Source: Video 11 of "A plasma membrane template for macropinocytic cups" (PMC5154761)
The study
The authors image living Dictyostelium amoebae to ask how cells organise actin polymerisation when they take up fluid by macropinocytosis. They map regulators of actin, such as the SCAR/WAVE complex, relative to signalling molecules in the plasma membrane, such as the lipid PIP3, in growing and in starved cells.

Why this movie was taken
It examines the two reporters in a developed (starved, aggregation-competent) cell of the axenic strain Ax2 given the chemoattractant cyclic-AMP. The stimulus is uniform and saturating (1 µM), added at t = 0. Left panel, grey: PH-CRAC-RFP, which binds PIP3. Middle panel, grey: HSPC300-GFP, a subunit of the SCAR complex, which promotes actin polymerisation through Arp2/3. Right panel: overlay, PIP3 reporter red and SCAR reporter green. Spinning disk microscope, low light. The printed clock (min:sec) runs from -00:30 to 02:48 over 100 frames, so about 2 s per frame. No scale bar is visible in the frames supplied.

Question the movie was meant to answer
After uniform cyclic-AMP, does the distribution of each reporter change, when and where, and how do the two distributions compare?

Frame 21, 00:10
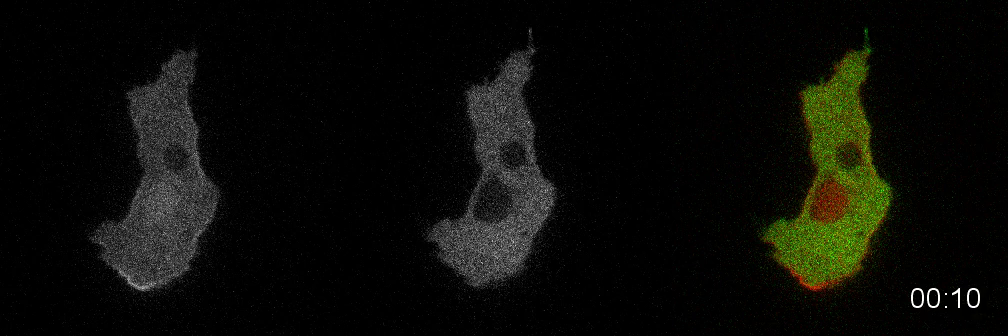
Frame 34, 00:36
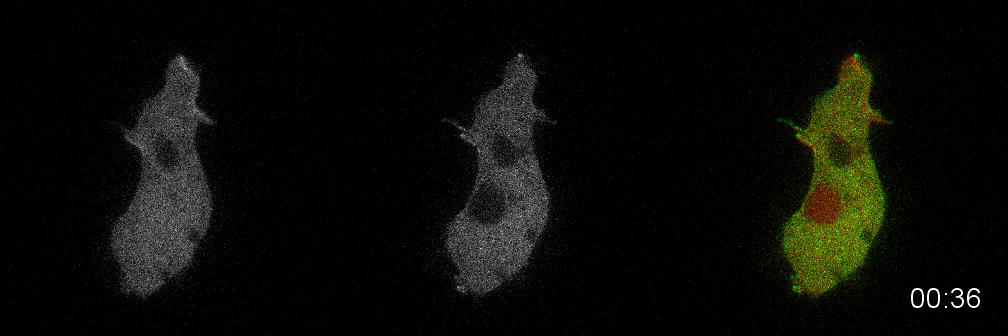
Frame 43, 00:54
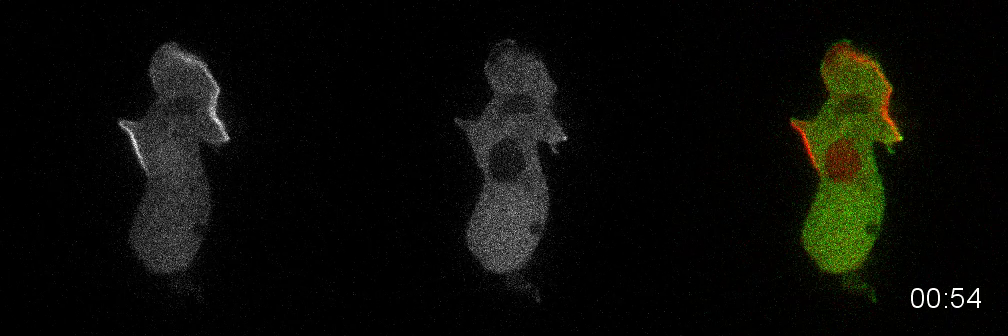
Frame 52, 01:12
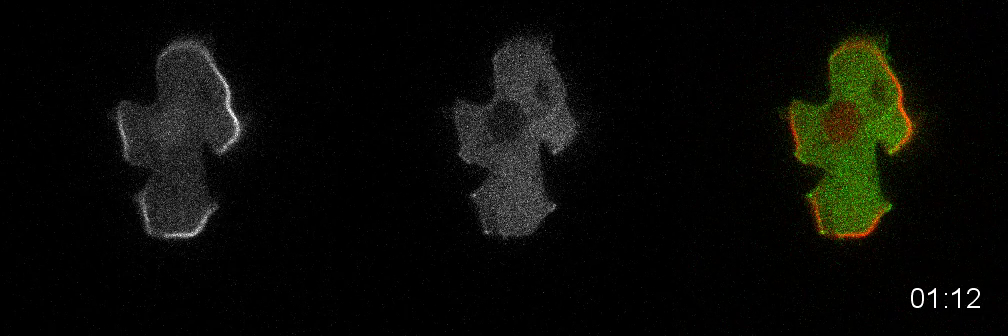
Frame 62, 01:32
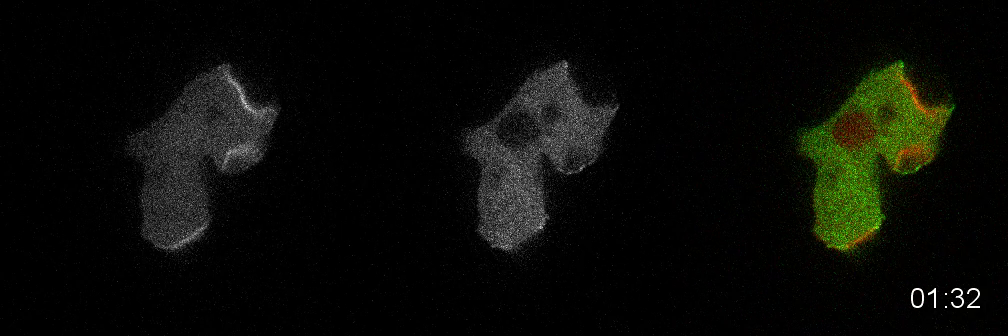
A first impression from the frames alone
SCAR changes its spatial rule within one stimulus: nearly global and brief, then confined to patch borders. Seen: SCAR edges the base at 00:02, lines about two-thirds of the outline at 00:04 (earlier notes) and is back in the cytosol by 00:06-00:08, when PIP3 still lines most of the membrane. After 00:40 SCAR is weak along the middle of bright PIP3 patches and sits at their ends or rims. Inference: the first wave probably uses a receptor route (perhaps Rac activation) that bypasses whatever places SCAR at patch edges. Alternatively, patches need seconds to build an interior that excludes SCAR, and the first PIP3 layer is too young.

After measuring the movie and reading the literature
SCAR lines cell briefly, then avoids patch middles
In one starved amoeba flooded once with chemoattractant, the actin-switching SCAR complex lined most of the visible edge for about one frame, and the PIP3 patches that grew half a minute later had no extra SCAR in their middles; the paper's own figure already shows both, and fast SCAR recruitment was known.

What is missing comes first. The idea that SCAR switches control systems needs more stimulated cells, faster imaging, and loss of PI3-kinase, Ras or Rac. None is available here: there is 1 cell and 1 stimulus, and no other listed movie repeats it. The mechanism is therefore untested.

What is seen is simpler. A starved Dictyostelium cell given cyclic-AMP makes PIP3 first over its whole outline and later in patches that become macropinocytic cups. SCAR at the rim rises from 0.844 ± 0.013 of cytosol to 0.93 at 2 s and 1.31 at 4 s, and is back at 0.86 by 6 s, when PIP3 is maximal. At 4 s, 70% of the outline is above the pre-stimulus 95th percentile. Bright PIP3 without SCAR rules out colour bleed-through. Focus shifts at 2-4 s; the vacuole still looks faint at 6 s with the SCAR rim gone, so defocus is unlikely to be the whole story, but it weakens the 2 s lead.

At 4 s SCAR neither avoids bright PIP3 nor prefers its borders; its rise with PIP3 is only borderline against rotated data.

Later patches have no extra SCAR at their centres (64 patch-frames: 0.88, against 0.89 elsewhere). 'Confined to borders' goes too far: 48% of bright SCAR points lie near patch ends, twice chance, but 52% do not. On average the ends (0.91) exceed membrane just outside (0.83-0.84) but not membrane further away (0.90-0.92), and in frames 39-44 they fall below it. Video 10, a vegetative cell, shows the border clearly with the same measure: edge above centre in 86% of 122 patch-frames. The weak result here is thus partly low signal and thin cup lips outside the mask.

Two sequential responses, a receptor-driven flash then self-organised patches, describe this best. One rule with different timing also fits: a cell-wide flash has no border. SCAR on the youngest PIP3 is slightly raised, but those patches are too short to separate centre from ends.

The source paper pictures both patterns: Fig 5H has a SCAR-lined outline at 4 s, and the kymograph has green just before red. The passages read discuss SCAR only in the second phase. The nearest other paper opened, PMC8700165, reports fast peripheral SCAR recruitment by cyclic-AMP as already described, with longer-lasting puncta after folate. What is left is an unremarked contrast in one cell, resting on one strong frame.

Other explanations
(a) One rule, different timing: a global PIP3 layer has no border, so SCAR appears everywhere and is then cleared as PIP3 matures. For: SCAR is lost as PIP3 peaks; at 36-44 s SCAR on PIP3-positive membrane is 0.92-1.03 against 0.86-0.88 elsewhere, then 0.81-0.84 by 46-50 s. Against: by patch, frames 34-38 give centre 0.90, ends 0.90, off 0.88 (median length 23 px), so the interior is unresolved. About 0.3.
(b) Excitable front: SCAR leads any Ras/PIP3 excitation, in time when global and in space when spreading. Overlaps (a) and is not separable from it here. For: one-frame lead. Against: at 39-60 frames-scale average no strong outer front is seen (just outside 0.83-0.84). About 0.3, overlapping.
(c) Focus shift on stimulus addition. Halo rises and both cytosols dim at 2 s; the vacuole fades at 4 s. By eye it is still faint at 6 s when the SCAR rim is gone. The automatic vacuole reading at 6 s fell elsewhere in the cell and its ratio is inflated by PIP3 reporter leaving the cytosol, so it is not a usable control. Could alter the amplitude and the 2 s lead; unlikely as sole cause, about 0.1.
(d) Bleed-through: excluded as main cause; SCAR is flat at 6-8 s and 50-80 s while PIP3 is bright, and SCAR rises at 2 s without PIP3.
(e) Folds and corners: may supply part of the weak late end signal; S-P correlation along the rim is already 0.4-0.7 before stimulus.

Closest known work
Nearest opened besides the source: PMC8700165. It states that brief cyclic-AMP 'has also been described to cause rapid recruitment of the Scar/WAVE complex to the cell periphery' and shows GFP-Nap1 moving to peripheral puncta after folate or cyclic-AMP. Same: fast peripheral recruitment. Differs: no PIP3 comparison in the passages read; puncta last at least 60 s with folate, against about 2 s here, which goes against a general brief flash. The PNAS paper it cites was not available (id guessed).
PMC5154761 (source; Fig 5 opened): both patterns pictured.
PMC6413885: separate signalling and cytoskeletal excitable networks; the Rac reporter's cyclic-AMP response needs the cytoskeleton. Same kind of idea; no SCAR in the passages read.
PMC7614961: Scar/WAVE ring around PIP3 domains; no cyclic-AMP in the passages read.
PMC7616836: how SCAR is placed at edges is unknown; suggests an inhibitory Ras/PIP3 zone within a larger Rac zone; Leep1 as possible inhibitor. Fits rival (a).
PMC5813501: cyclic-AMP-triggered PIP3 patches are self-organising.
PMC7425996: cyclic-AMP does not change Scar phosphorylation. PMC3795335: no match. Unavailable: PMC3941052, PMC8127007.
Left as new: only the side-by-side contrast, in one cell, of SCAR ending while global PIP3 peaks.

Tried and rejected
Came out against or null: SCAR-PIP3 match at 4 s after subtracting a later rim map, rho 0.32, null -0.39 to 0.43; border preference at 4 s, 58% within null; late ends below off-patch membrane in frames 39-44; far off-patch SCAR (0.90-0.92) equals end SCAR; 52% of late bright points not near ends; young-patch centre not above ends. At 8-10 s detrended SCAR tends to be lower where PIP3 is higher (rho -0.39, within null at 8 s; -0.25, just outside null at 10 s). Withdrawn: my earlier statement that vacuole blur was measured as equal at 6 s. Positive control: the measure finds the edge signal in Video 10. First script failed. Three searches did not return a two-phase actin paper. Not run: cell-to-cell repeat, 3D, perturbations (no data).

